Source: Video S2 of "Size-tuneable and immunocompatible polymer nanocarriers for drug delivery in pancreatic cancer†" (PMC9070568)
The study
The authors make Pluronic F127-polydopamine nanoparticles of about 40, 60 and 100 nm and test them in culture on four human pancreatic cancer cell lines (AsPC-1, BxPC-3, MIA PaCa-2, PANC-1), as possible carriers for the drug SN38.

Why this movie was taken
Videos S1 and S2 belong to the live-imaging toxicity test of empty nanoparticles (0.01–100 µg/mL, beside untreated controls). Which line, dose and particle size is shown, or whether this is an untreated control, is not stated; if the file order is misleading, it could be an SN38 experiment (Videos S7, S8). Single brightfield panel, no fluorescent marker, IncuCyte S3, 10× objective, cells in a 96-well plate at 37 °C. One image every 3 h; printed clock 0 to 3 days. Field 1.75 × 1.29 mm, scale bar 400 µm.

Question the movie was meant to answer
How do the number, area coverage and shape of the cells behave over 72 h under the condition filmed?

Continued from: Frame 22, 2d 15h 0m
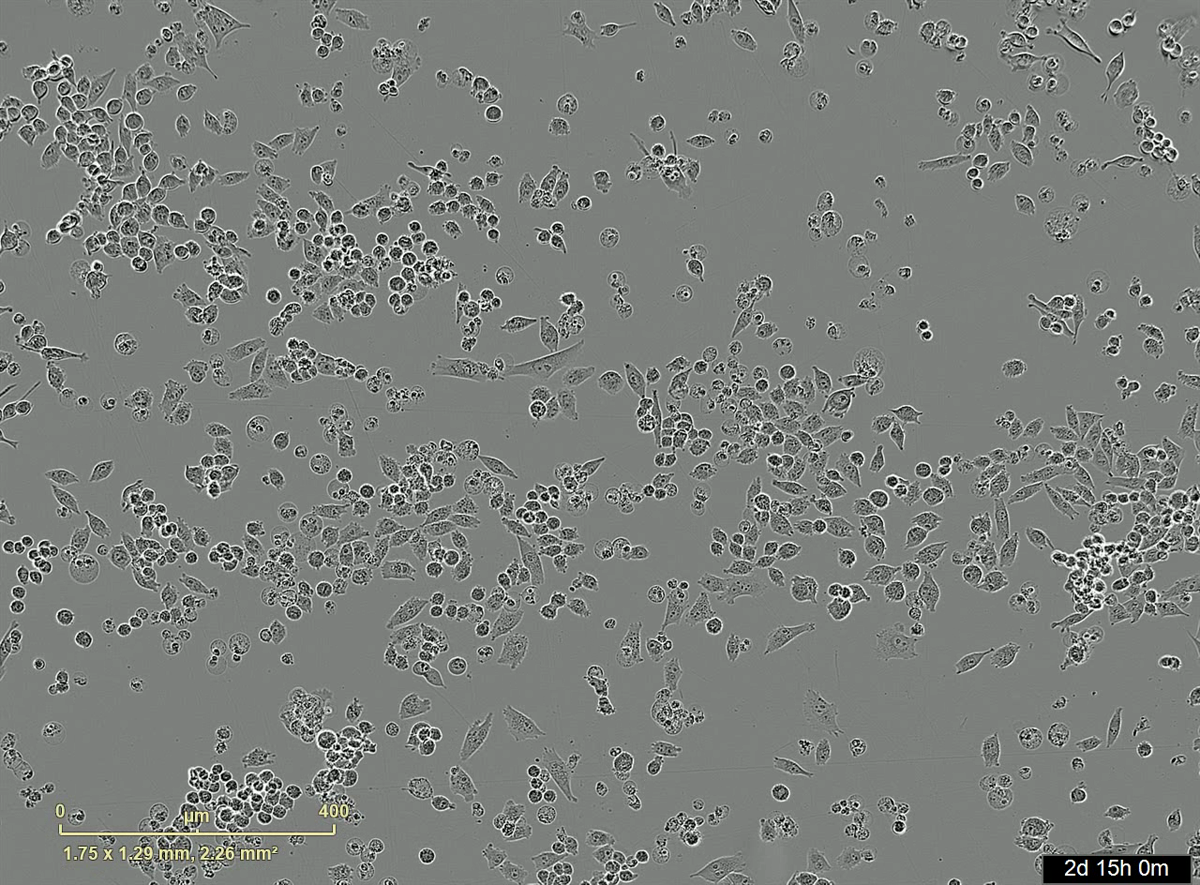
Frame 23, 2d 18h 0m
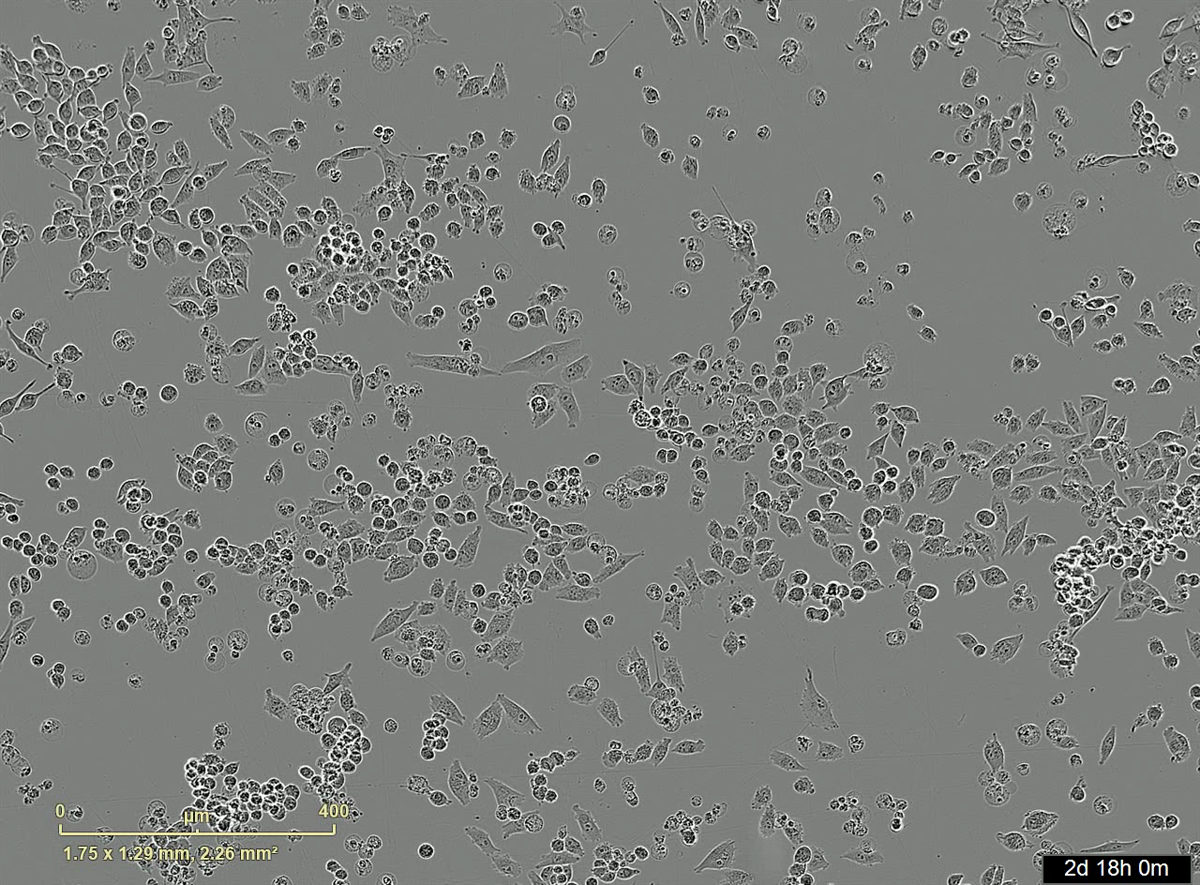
The cells are still dividing on open plastic while crowded neighbours pile upward. Well to the right of the central island, an isolated ragged cell is replaced by a touching pair, best explained by division. Nearer the island, a tight round pair has separated into two ragged cells, probably sisters re-forming adhesions and beginning to crawl apart. Below the island, a bright two-lobed body may be caught in cytokinesis, though two touching cells could look the same. To its right, a flat, ragged cell gives way to a crisp-rimmed sphere, perhaps entering mitosis.

The star-shaped cell has shrunk to a granular, round body about 30 µm across; mitotic rounding, detachment or early death all remain possible.

The right-hand mound has packed tightly again, and another bright pile has formed in the upper left cluster. I called this cohesion transient too quickly: piling recurs, probably as cell-cell adhesion and contraction compete with spreading. Swollen remnants persist, with no obvious new wave.

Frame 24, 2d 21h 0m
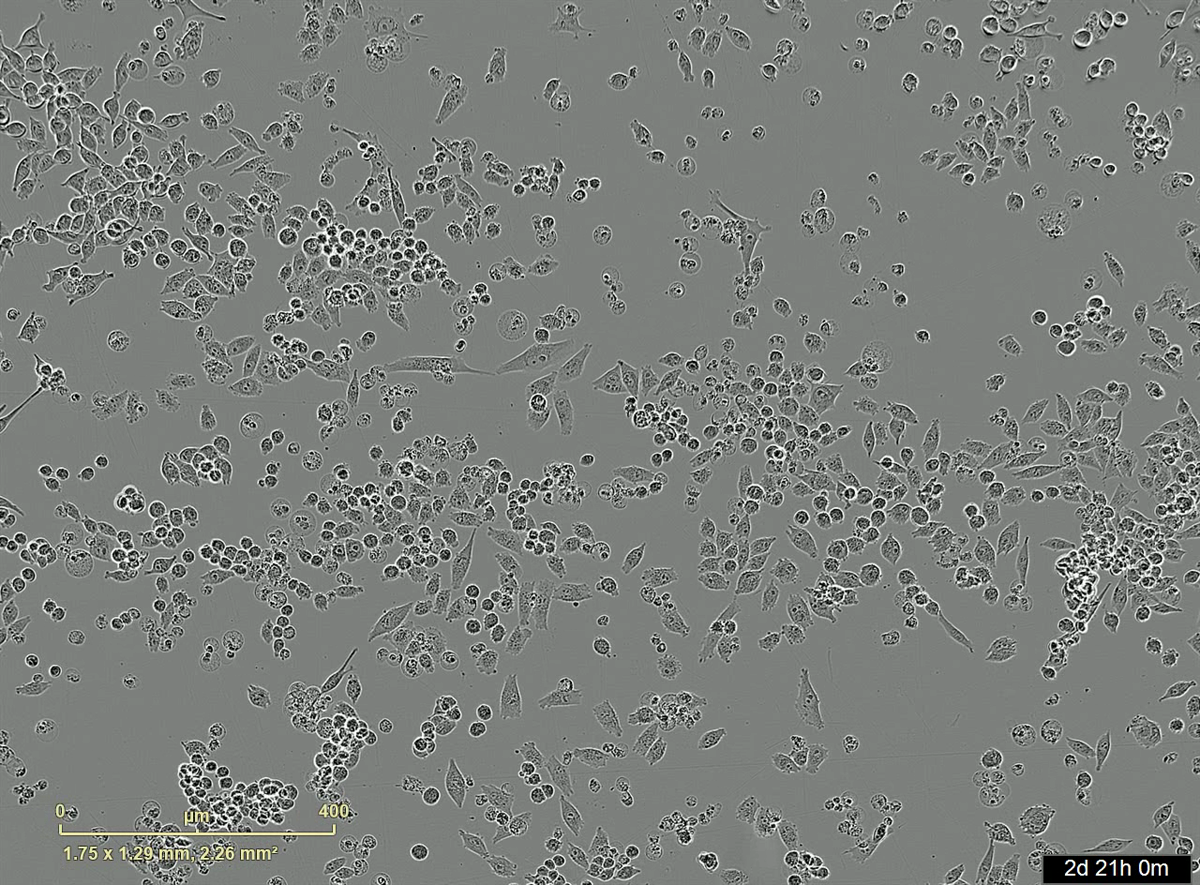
Several candidate mitoses from the last frame now look completed, so division continues late in the third day. Below and right of the central island, the bright two-lobed body gives way to two ragged, flattening cells slightly to its left, which favours cytokinesis followed by re-adhesion over two cells merely touching. Farther right, an isolated crisp-rimmed sphere is replaced by a touching pair of smaller round cells, best explained by division. The large sphere below it has given way to a short chain of smaller cells; division fits, but a spindle and other neighbours have joined, so sisters cannot be assigned.

Volume control still fails sporadically: between the upper left cluster and the central island, a compact round cell appears to have ballooned into a pale granular sphere about 45 µm across.

The upper left pile has broadened into smooth round cells, while the right-hand mound keeps a tangled core with more distinct cells around it. Piling thus persists despite free plastic nearby, so lack of space alone does not explain it.

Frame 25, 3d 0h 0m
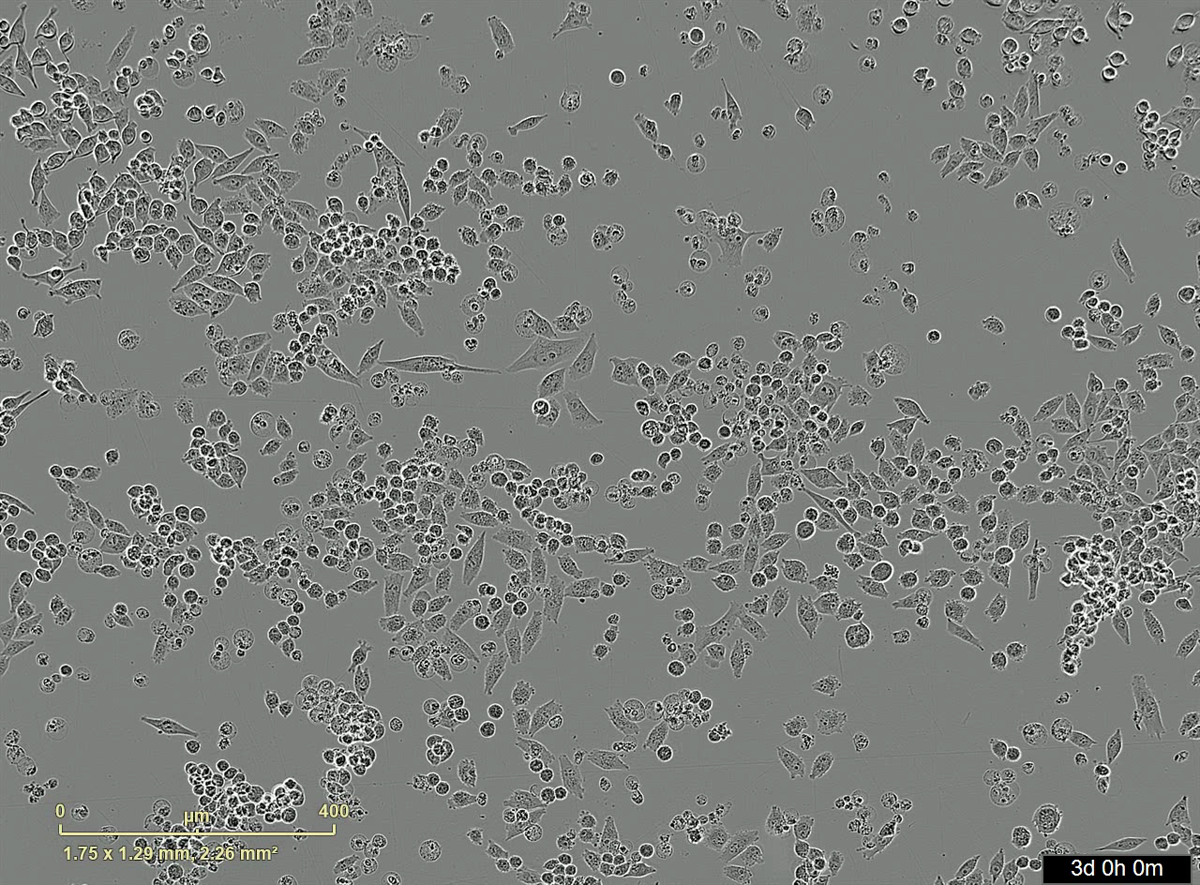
The cells end the three days still dividing and re-spreading, with swelling death in the background. Just above the lower-left piles, an isolated ragged cell gives way to two smaller ones side by side, best explained by division. Farther up, two nearby pairs of compact round cells have both become ragged and flattened, probably sisters whose adhesions re-formed and whose actin edges pushed outward again. Broad wedges and spindles now also crowd around an old group of ghosts below and left of the central island, so living cells can spread beside the dead without obvious harm.

Spreading remains reversible: the long spindle reaching over the nearby swollen cluster is no longer seen, with shorter cells now above it. The right-hand mound persists.

The population is far larger than the sparse starting one. Cells and remnants now cover nearly half the field, against about 14% at the start, and the last intervals added as much area as any before, so division has clearly outpaced loss and no plateau has been reached. Ghosts inflate the area and piles hide cells, so this is only a guide to number. Filmed without a control, it neither shows nor excludes nanoparticle toxicity.

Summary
These adherent pancreatic cancer cells multiply through a repeating cycle: they grip and spread, probably by integrin adhesions and actin protrusion, round up, divide and re-spread. At 0 h they were sparse and mostly round. By 9 h many had flattened into spindles and wedges, and by 18 h round cells were being replaced by larger groups of smaller ones, best explained by division. Similar replacements continued to 3 d.

Death ran alongside from the start. A few cells were already swollen at 0 h, and by 3 h about 25 more, roughly a tenth of the population, had ballooned into pale, granular spheres, probably as membranes leaked and water entered. These ghosts persisted for many hours. Swelling was conspicuous again around 1 d 9 h to 1 d 15 h, in a lower-left group and in the central island, yet living cells went on dividing nearby.

From about 2 d, growth was increasingly concentrated in patches, some piled into rounded mounds, while other regions, especially the upper right, stayed more open. The 3 d population is much larger than the first.

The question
The movie answers this partly. Area coverage rose in every interval, from about 14% at 0 h to 28% at 1 d 12 h, 33% at 2 d 0 h and 48% at 3 d 0 h, about 3.5-fold, doubling on average every 40 h without a plateau. Ghosts add to this area, and piled cells add number without adding much area. Cell number rose roughly three-fold, with wide uncertainty, because crowded and piled cells cannot be counted reliably and cells cross the field edges. Shape shifted from mostly round to a lasting mixture of spindles, wedges, round cells, mounds and swollen ghosts, with individual cells switching back and forth.

Growth therefore continued under this condition. The companion Video S1 shows similar-looking cells covering about 12% at first and 43% at 3 d, also about 3.5-fold, with ballooned cells and mounds as well, so neither is peculiar to this well. If one of the two is the untreated control, any slowing is small; but neither is labelled, so absence of toxicity cannot be claimed without a matched control, dose and cell line.

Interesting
1. Round cells pile into mounds beside free plastic (2 d 12 h, 3 d). Local cohesion and contraction may outweigh spreading, or the plastic may vary in adhesiveness. Confident in the piling, unsure of the cause. Test: image in 3D with cadherin and actin markers, block cadherin or ROCK, and coat wells evenly.

2. Cells die by ballooning, in an early field-wide burst (0 to 3 h), later in groups (1 d 12 h) and sometimes in isolation (1 d 21 h), and their ghosts linger. This could be necrosis, pyroptosis or late apoptosis; in other cells, apoptosis can progress to lytic secondary necrosis when caspase-3 cleaves DFNA5 (PMC5216131). Ghosts may inflate area-based confluence readings. Fairly sure of lysis, unsure of pathway. Test: propidium iodide, annexin V and caspase reporters, with pathway inhibitors, in treated and untreated wells, starting before dosing to separate handling from treatment.

3. Strongly bubbling clusters often become smooth again (1 d 3 h, 1 d 12 h, 2 d 12 h). Blebbing may accompany mitotic exit or weak adhesion rather than death. Moderately sure, since 3 h gaps blur cell identity. Test: image every few minutes with membrane, actin and histone labels.

